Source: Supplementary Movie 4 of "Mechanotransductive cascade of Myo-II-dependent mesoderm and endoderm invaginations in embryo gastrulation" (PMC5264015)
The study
The authors film living early Drosophila embryos and use magnetic particles in the cells, with tiny magnets nearby, to apply small forces. They ask how cell deformation relates to cell shape and to myosin II, the motor protein that pulls on actin, in normal embryos and in embryos with reduced levels of genes such as snail.

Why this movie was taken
It is the wild-type reference, with no RNAi and no magnetic stimulation, for companion movies of snail RNAi embryos without and with stimulation. Spider-GFP (Gilgamesh, green) marks cell membranes; Myo-II-mCherry (red) marks the myosin II light chain; overlap looks yellow or orange. Single panel, spinning disc microscope; according to the methods, imaging is of the ventral side, where the mesoderm cells lie, around the end of cellularization and after. The movie lasts 606 s in 100 frames, so about 6 s per frame (calculated); times count from the movie start. No clock or scale bar is seen in the two frames checked. Supplementary Movie 1 has the same genotype and duration and may show the same recording.

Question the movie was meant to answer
In an untreated embryo, what do the outlines of the cells and the myosin II signal do over time, and where?

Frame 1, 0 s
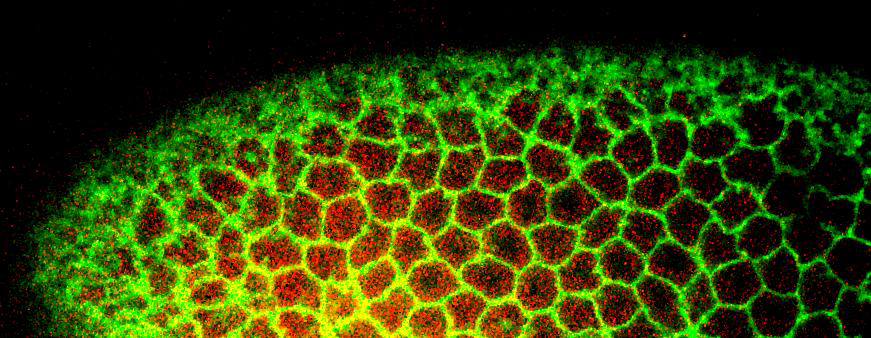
The mesoderm primordium is still a mostly unconstricted epithelial sheet, at or just past the end of cellularization. Its cells fit together as a polygonal mosaic outlined by Spider-GFP. Apical areas vary modestly, and no furrow interrupts the sheet. Toward the curved flank and the pole the outlines blur, probably because the optical section cuts those cells obliquely, so their small profiles need not mean constriction.

Myo-II-mCherry is a fine, grainy haze inside the cells, with no bright focus or network at the cell centres. That fits a largely cytoplasmic motor pool not yet assembled into an apical contractile meshwork, although crisp outlines suggest that the plane cuts the central cells below their apical cortex, where an early meshwork would be missed. The haze is stronger in one region of the sheet, near its border with the cropped edge, but membrane signal rises there too, so focal depth or illumination could contribute.

Other work shows that Twist and Snail drive apical myosin recruitment through Fog signalling, Rho1 and Rok. Myosin then pulls on an actin mesh anchored to adherens junctions: Snail-dependent pulses shrink the apex, and Twist-dependent stabilization holds the gain, folding the mesoderm inward. This untreated embryo sets the normal timing and location of myosin accumulation and constriction, against which snail-depleted embryos, with or without magnetic force, can be judged.

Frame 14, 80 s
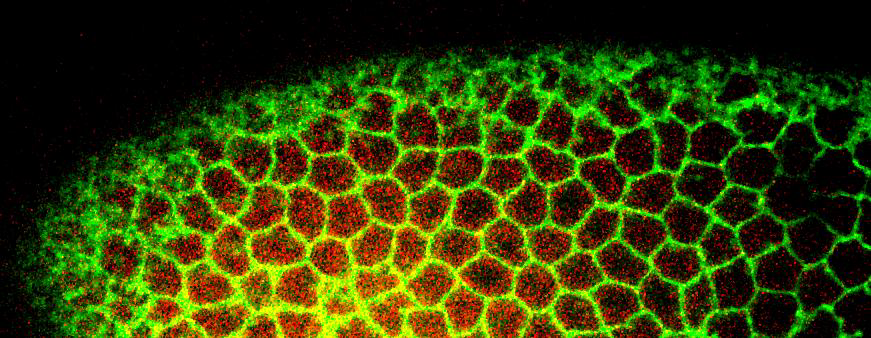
The mesoderm primordium is still in its pre-constriction phase: over these 80 s its cells jostle but no patch of apices shrinks, and no furrow begins. Central cells largely keep their neighbours and areas, with only small shape fluctuations. Myo-II-mCherry remains a grainy haze without medial foci or fibres, so there is no sign yet of the contractile apical network that would drive sustained constriction.

The clearest change is toward the pole and flank, where the mottled membrane gradually resolves into closed Spider-GFP outlines and several small profiles widen. This supports the earlier view that those small profiles were not constricted cells. The section probably now passes below the ruffled, domed apical surface and cuts the lateral membranes. Slight focus drift or embryo movement could do this, as could flattening of the apices, which is known to occur around the end of cellularization; one plane cannot separate them.

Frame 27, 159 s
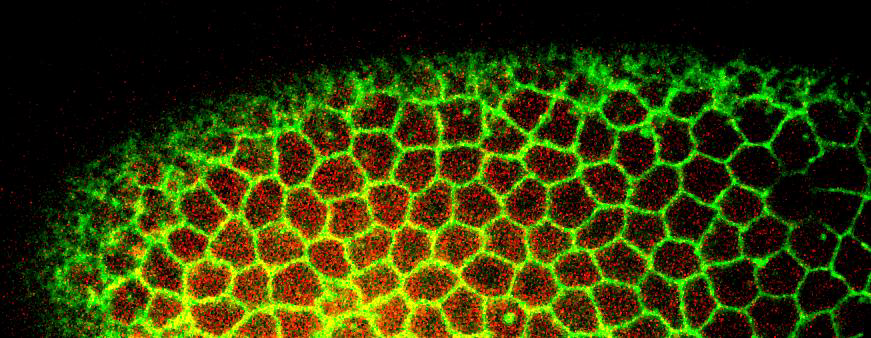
The central mesoderm primordium has not begun constricting at 159 s, but the first myosin II focus appears near the pole. Central cells keep their neighbours and areas, and Myo-II-mCherry stays a diffuse grain there. Near the pole, a faint myosin focus rises above this grain at 159 s, at the border of a cell cut close to its apical surface, where none stood out before. At one time point a lasting assembly cannot be told from a brief pulse.

The apical membrane is still being remodelled, but unevenly. Along the flank, Spider-GFP mottling resolves further into closed outlines, whereas near the pole cells that were well outlined at about 104–135 s narrow and blur again by 159 s. One of these borders the new myosin focus, so an early contraction is possible; a slight tilt or depth change could also blur them.

From about 110–116 s, one cell near the cropped edge holds a small Spider-GFP ring that persists; a similar ring was present in the same cell earlier and faded, so these structures recur. They could be vesicles or membrane folds cut in cross-section. In other work, tubular endocytosis helps flatten the apical membrane during cellularization (PMC3753550), but uptake is not demonstrated here.

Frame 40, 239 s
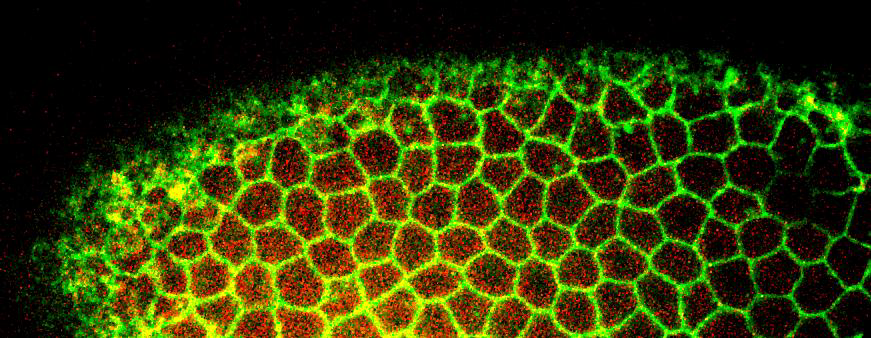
Myosin II is starting to concentrate into patches, first in cells near the pole. Several faint Myo-II-mCherry spots come and go there after 159 s and give way by 214 s to stronger patches that persist and brighten through 239 s. At the far end of the flank, faint myosin gathers at one cell border from about 184–190 s, and brighter patches follow from 214–220 s. Both sites lie where the section grazes the curved apical surface, so this is probably early apical actomyosin assembly. Spider-GFP brightens in the same patches, however, so crowded or folded membrane entering the plane could add to the signal.

Several cells bordering the polar patches narrow modestly, as contraction would produce, but tilt of the section remains possible. Central cells keep clear outlines, unchanged areas and diffuse myosin, with no furrow. The plane probably cuts them below the apical cortex, where myosin could already be accumulating unseen, so their lack of foci does not date its onset.

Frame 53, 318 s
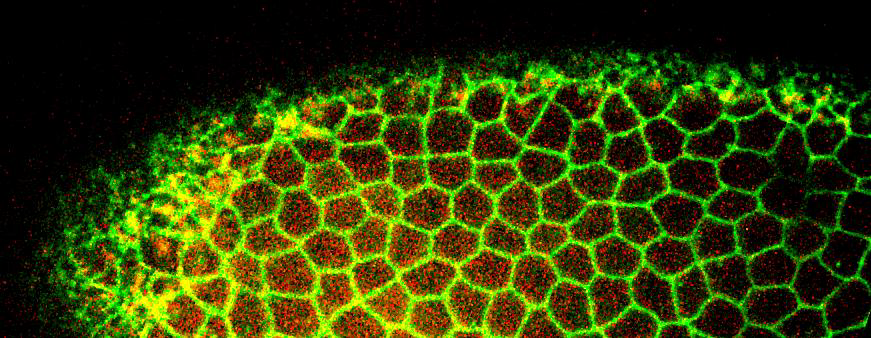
The mesoderm starts to contract as a sheet while myosin II assembly at the apical cortex spreads. Between 239 and 318 s, cells on the flank side and on the cropped-edge side move toward each other, shortening the tissue between them by about 8%. Central cells lose about 13–15% of their area, mostly after 280 s and almost entirely across this direction of approach, although their myosin still looks diffuse. They are probably cut below their apices, so the contracting network itself would lie above the plane.

Myo-II-mCherry patches now fill a broader band around the pole and recur along the whole flank. From 263 s, some form loose foci inside cell outlines where myosin exceeds Spider-GFP, so crowded membrane alone does not explain them; medial actomyosin is the likelier source. Individual foci shift or fade within 10–20 s while the band as a whole strengthens, as expected if pulsed assembly is gradually stabilised, though I cannot show that cell by cell.

At the band's inner edge, one well-outlined cell keeps its size until about 294 s, then narrows and is replaced by a myosin-rich patch by 318 s, while its neighbour barely changes. That fits apical constriction, but the section rising toward the apical surface could look the same. Polar cells may also belong to the gut primordium, where Fog likewise recruits myosin in other work. No furrow is visible.

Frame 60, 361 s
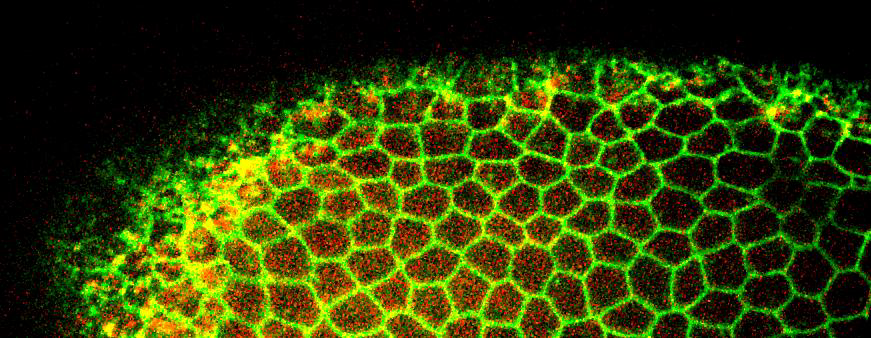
The whole sheet is now converging on a central line, and myosin-filled cells narrow at its polar end. From 318 to 361 s, flank-side cells and cropped-edge-side cells each move inward by about a quarter of a cell diameter, shortening the tissue between them by about 12%. Central cells lose a further sixth of their area, becoming narrower across the line but no longer along it. Movement from opposite sides argues against embryo rolling and fits collective contraction, although myosin in the central cells still looks diffuse in this plane.

At the inner edge of the polar band, one closed cell narrows gradually, fills with Myo-II-mCherry by about 349–355 s and is a small myosin-rich patch by 361 s. Its neighbour nearer the flank holds its area until 349 s, then shrinks within about 12 s as myosin appears inside it, while the next cell inward stays open and diffuse. A medial focus in a more polar cell fades by about 331 s, whereas patches in two edge cells last from about 337–343 s, consistent with transient and more persistent assembly coexisting.

Fast narrowing with rising medial myosin fits apical constriction, but the outer polar membrane fades meanwhile, so a changing section could also bring myosin-rich apices into view. Flank foci continue, including one at a cell junction from about 349 s. No furrow is visible.

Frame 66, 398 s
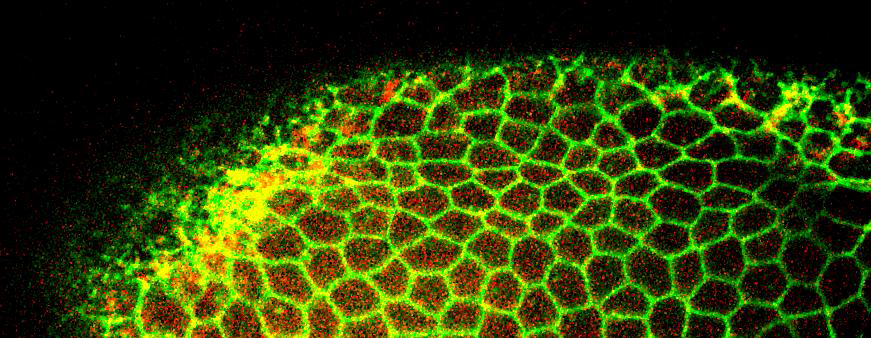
The myosin-rich band beside the pole is consolidating into one compact patch while the sheet goes on converging from both sides. One medial-myosin cell merges into the patch by about 380 s. The open cell next to it flattens from 367 s to a sliver by 380 s, then loses its outline. A third shrinks more slowly as Myo-II-mCherry rises inside it from 386 s. Apical contraction is the likely source, though cells sinking or tilting through the plane could add to it.

The tissue between flank-side and cropped-edge-side cells shortens by another 11% or so from 361 to 398 s. Central cells lose about a fifth of their area and look elongated along the future fold, but their length stays the same; only their width falls. They are therefore narrowing rather than being stretched toward the patch. Their myosin remains diffuse, so contraction above this plane or squeezing by neighbours could narrow them.

Nearer the cropped edge, open outlines replace much of the patchy polar band, so the patch does not simply advance inward everywhere; tissue movement or section depth contributes. On the flank, a myosin-dominant focus persists from 386 s, and junctional patches strengthen farther from the pole. No furrow is visible.

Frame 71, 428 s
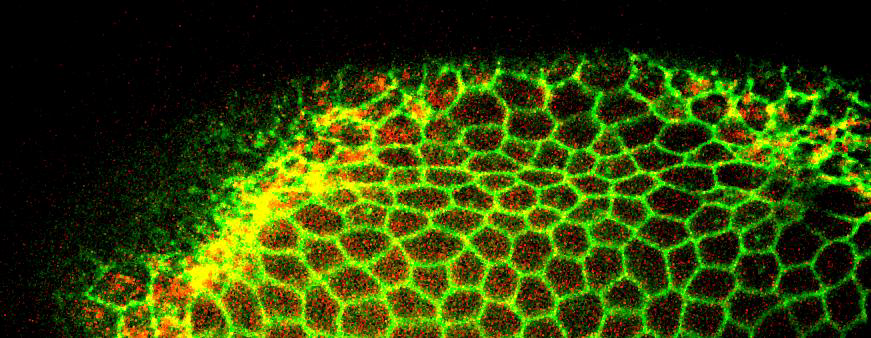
Myosin II assembly is now rising fastest at the far end of the flank, where scattered patches become a cluster of small, myosin-rich apices. Medial Myo-II-mCherry foci strengthen in several cells by 410 s. By 422–428 s, two initially open cells at the cluster's inner border fill with myosin and one of them narrows, while a neighbouring junctional focus persists throughout. Myosin clearly exceeds Spider-GFP in many foci, so this is more likely apical contractility than folded membrane. A change in section height could still contribute, since the cells just inward have dim, blurred outlines.

The polar patch tightens into a narrower band. Beside the cropped edge, one open cell appears to shrink as myosin fills it from about 416 s.

Between the two myosin-rich regions, rows of cells with only diffuse myosin go on narrowing across the line that joins the regions, and by 428 s they are about half as wide as at 239 s. They do not lengthen along that line, so they are not simply being drawn out by tension between the clusters. Anisotropic constriction above this plane fits better, as does compression from the sides, from which cells keep moving in at a faster pace. No furrow is visible yet.

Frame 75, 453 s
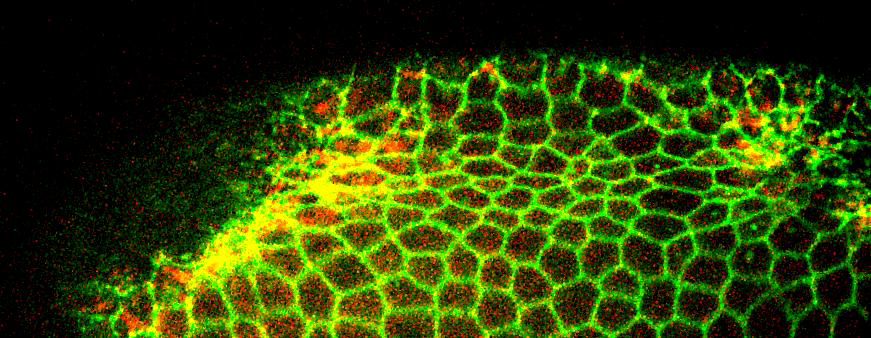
The tissue keeps converging, faster now, on a stripe that joins the two myosin-rich regions. Cells on the flank side and on the cropped-edge side both move inward, and the gap between them closes about four times as fast as at 239–318 s. Beside the pole, a myosin-filled cell is squeezed to a strip by about 447 s and then lost in the patch. The long cell next to it thins and gains Myo-II-mCherry at 453 s, while two inner-border cells flatten as their myosin rises from about 441–447 s.

The far-end cluster also compacts inward, with open, myosin-poor outlines on its flank side. Whole-embryo imaging in other work finds apical myosin building up uniformly along the head-to-tail axis (PMC9187723), so two separate clusters probably mark where the curved apical surface meets this plane, even though real contraction occurs within them.

Between them, several rows are flattened along the stripe and become slightly shorter as well as narrower, so stretching of passive neighbours is unlikely to explain them. In other work, mesoderm apices shrink mainly across the fold axis, in chains along it (PMC8284804); these cells may be doing so above this plane. No furrow is visible yet.

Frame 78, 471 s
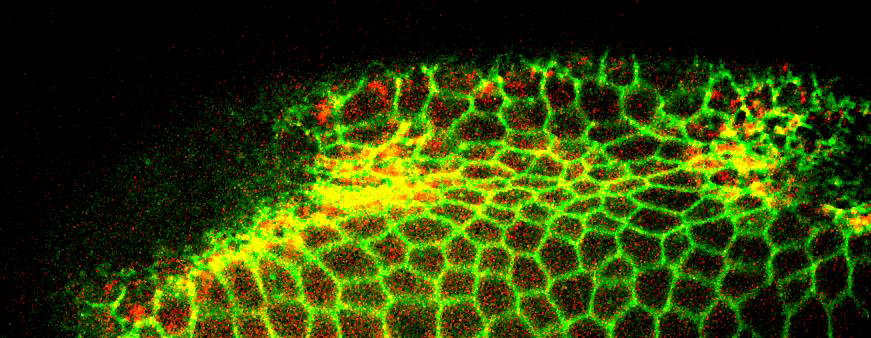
The mesoderm cells are now linking the two myosin-rich regions into a nearly continuous stripe, consistent with collective, anisotropic apical constriction. Myo-II-mCherry and membrane signal spread inward from the polar patch between 459 and 471 s, while the far-end cluster brightens and condenses toward the same line. On the patch's inner border, a myosin-filled oval cell thins progressively into a strip with separate foci, and the cell next to it also shrinks as its myosin rises. The next cell out stays open, so narrowing is graded with distance from the stripe.

Between the clusters, several rows flatten further and their shared borders gain myosin signal, although packed membranes could add to it. Flank-side cells move toward the stripe but remain open, as passively pulled neighbours would.

At the polar end, outlines beside the stripe fade and leave a dark notch by 471 s. This could be early inward bending, or tissue leaving the plane by tilt; a furrow is not yet established.

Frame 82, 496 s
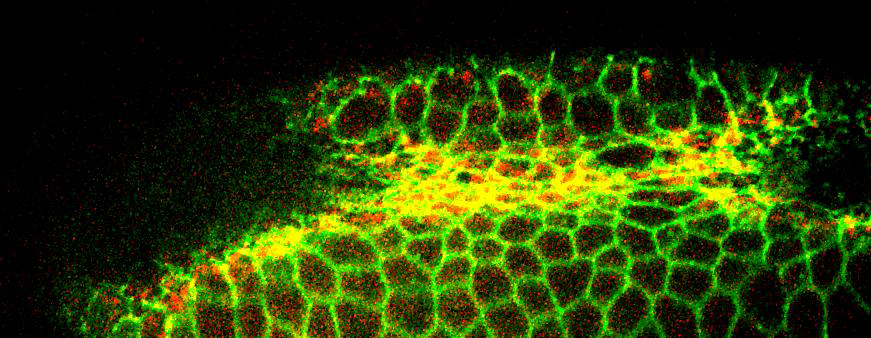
The mesoderm is now starting to fold inward: the stripe of contracting apices closes along its length while its ends drop out of this plane. Between 471 and 496 s the flattened middle rows become crowded myosin-rich slivers, so Myo-II-mCherry joins the two clusters. At the polar end the once-saturated patch fades inward, and the dark notch lengthens between rims of outlined cells. The far end darkens similarly.

Loss at both ends while the middle fills argues against simple tilt. It fits an apical surface descending through a fixed plane, reaching it first where embryo curvature makes it lowest. The ends need not fold first: in whole-embryo imaging elsewhere the furrow forms earlier and deeper in the middle, then propagates toward the poles (PMC9187723). The earlier idea of myosin spreading inward from the ends may likewise partly reflect apices sinking into view.

Recruitment probably continues too: a border cell beside the polar patch gains myosin by 484 s and is squeezed to a strip by 496 s. Flank cells stay open as their outlines clear, and one myosin-poor oval persists inside the stripe, so constriction remains uneven. Fold depth cannot be measured here.

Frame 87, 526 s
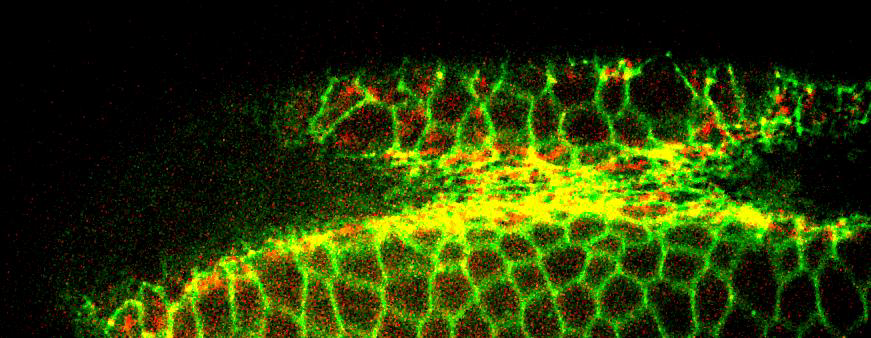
The mesoderm fold opens further in this plane, from its ends toward its middle, while the remaining open cells in the stripe are drawn into contraction. The last large myosin-poor oval, on the flank side of the stripe, keeps its size to 502 s, fills with Myo-II-mCherry by 508–514 s and is a myosin-rich sliver by 526 s. Two long cells on the cropped-edge side of the stripe thin and gain myosin over the same period. Rising myosin with narrowing supports late constriction, although apices sinking into the plane would look similar.

At both ends, contracted apices dim to haze between persistent rims, and the gap lengthens steadily into a V. This retreat from both ends strengthens the case for inward bending over tilt, but its order probably follows the embryo's curvature rather than the order in which the tissue folds. The middle stays in the plane, crowded but not visibly narrower, so the furrow is not yet open along its full length here.

Cells on both sides of the stripe stay open and several become longer toward it, as if pulled, most clearly near the polar end. Flank-side cells carry scattered myosin foci without clear shrinkage. The thick myosin-rich line along the cropped-edge-side rim may partly be bent surface seen edge-on.

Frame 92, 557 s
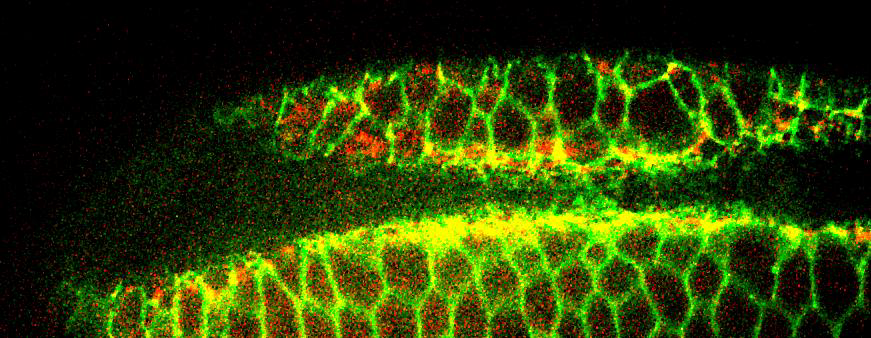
The mesoderm fold now runs along the whole visible stripe: its crowded middle apices have sunk out of this plane, joining the openings from both ends into one furrow. The slivers thin out from about 539 s and are nearly gone by 551-557 s, leaving a faint haze richer in Spider-GFP than in Myo-II-mCherry. Myosin has probably been carried inward with its apices rather than disassembled, because both rims stay myosin-rich.

Cells are also being drawn over the lip. On the cropped-edge side, a small oval cell touching the rim flattens by 539 s and merges into it by about 551 s, while the larger cell behind it approaches without shrinking much. This looks more like tissue rolling into the fold than new apical constriction, and supports reading the bright rim as partly bent surface seen edge-on.

The rims separate slightly, so the furrow has not closed at this level. Flank cells stay mostly open, although a few near the polar end gain patchy myosin.

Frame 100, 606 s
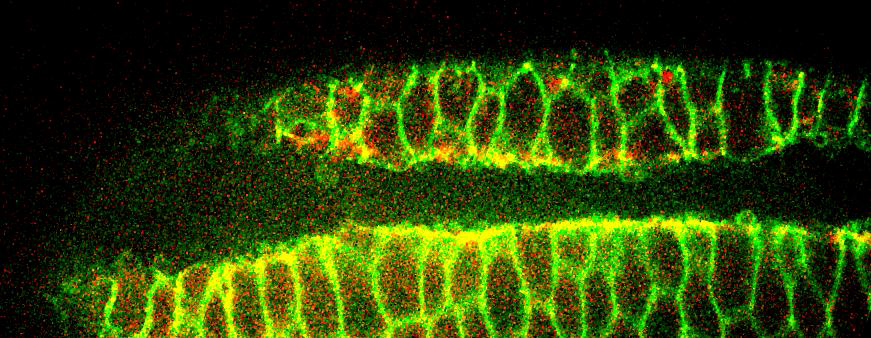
The mesoderm furrow now stays open at this level while more surrounding tissue turns over its lips. The last membrane scraps between the rims clear by about 575-582 s, consistent with contracted apices sinking farther. On both sides, small cells at the lip merge into the rim, bringing larger cells behind them to the edge. The thick cropped-edge rim thins to a smooth, still myosin-rich line as its neighbours lengthen toward the furrow. Pull from the invaginating mesoderm probably stretches these cells, but cells tilting at the bend would also be cut as longer profiles.

Myo-II-mCherry remains dynamic on the flank. Medial patches near the pole largely fade by 575 s, but new myosin gathers along the polar end of the flank-side lip from about 594 s and brightens to 606 s. One large cell gathers myosin along its furrow-facing edge at 582-588 s, then retains mainly foci near its corners as its outline narrows. That fits transient contraction, though rolling out of plane could also shrink its outline. The rims draw slightly closer toward the far end but not elsewhere, so the recording ends before furrow closure.

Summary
The mesoderm folds because myosin II assembles at cell apices and pulls on actin anchored to junctions, shrinking many apices together (mechanism from other work). Central cells keep their areas and neighbours until about 239 s, with diffuse Myo-II-mCherry. The first faint myosin focus appears near the pole at 159 s and at the far flank from about 184–190 s; persistent patches follow by 214–220 s, and by 318 s some are medial foci that come and go. Between 239 and 318 s the sheet begins to converge from both sides on a central line, then speeds up. Central cells narrow across this line to about half their width by 428 s without lengthening, while cells bordering the myosin-rich regions narrow as they fill with myosin. A nearly continuous myosin-rich stripe forms at 471-496 s. Its ends leave the plane first and the middle follows by 551-557 s. At 606 s an open furrow lies between myosin-rich lips, bordered by cells lengthened toward it. Closure is not recorded.

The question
The movie answers this partly. In this plane the order is clear: outlines are stable and polygonal at first, myosin patches are present near the pole and far flank at 239 s, and convergence with loss of central cell area is under way by 318 s. Crowded, myosin-rich slivers form a stripe at 496 s, and by 606 s these have left the plane, leaving a furrow with myosin-rich lips. Cells outside the stripe stay open, then lengthen toward the furrow. The snail RNAi companion keeps open outlines and diffuse myosin, with no furrow, for its 534 s, as expected if these changes need Snail. Onset and cause are less clear. One plane cuts the curved embryo at different heights, so the pole-first order of myosin and the ends-first opening probably reflect geometry; whole-embryo imaging finds apical myosin uniform along the axis and the furrow forming first at mid-length (PMC9187723). True apical constriction rate and fold depth cannot be measured.

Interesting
1. Middle rows lose about half their width by 428 s while their length stays the same or falls slightly and their myosin still looks diffuse. Simple stretching between the two myosin-rich regions would have lengthened them, so constriction above this plane or sideways compression is likelier. Elsewhere, apices constrict mainly across the fold, in chains along it (PMC8284804). The shape change is clear, the cause uncertain. Depth stacks with laser cuts across and along the stripe would test it.

2. One myosin-poor oval cell keeps its size within the stripe until about 502 s, then fills with myosin and becomes a sliver by 526 s. It may constrict late, perhaps after being strained by neighbours, or its apex may simply sink into view late. My confidence is low for one cell. Tracking many cells in 3D, and locally stretching or releasing late ones, would help.

3. Both lips keep a myosin-rich edge to 606 s, smooth and nearly continuous on the cropped-edge side and patchier and changing on the flank side, while bordering cells lengthen toward the furrow. It could be a supracellular cable or bent apical cortex seen edge-on. Persistence is clear, a cable only possible. Cross-sectional imaging and cutting the line to measure recoil would distinguish them.

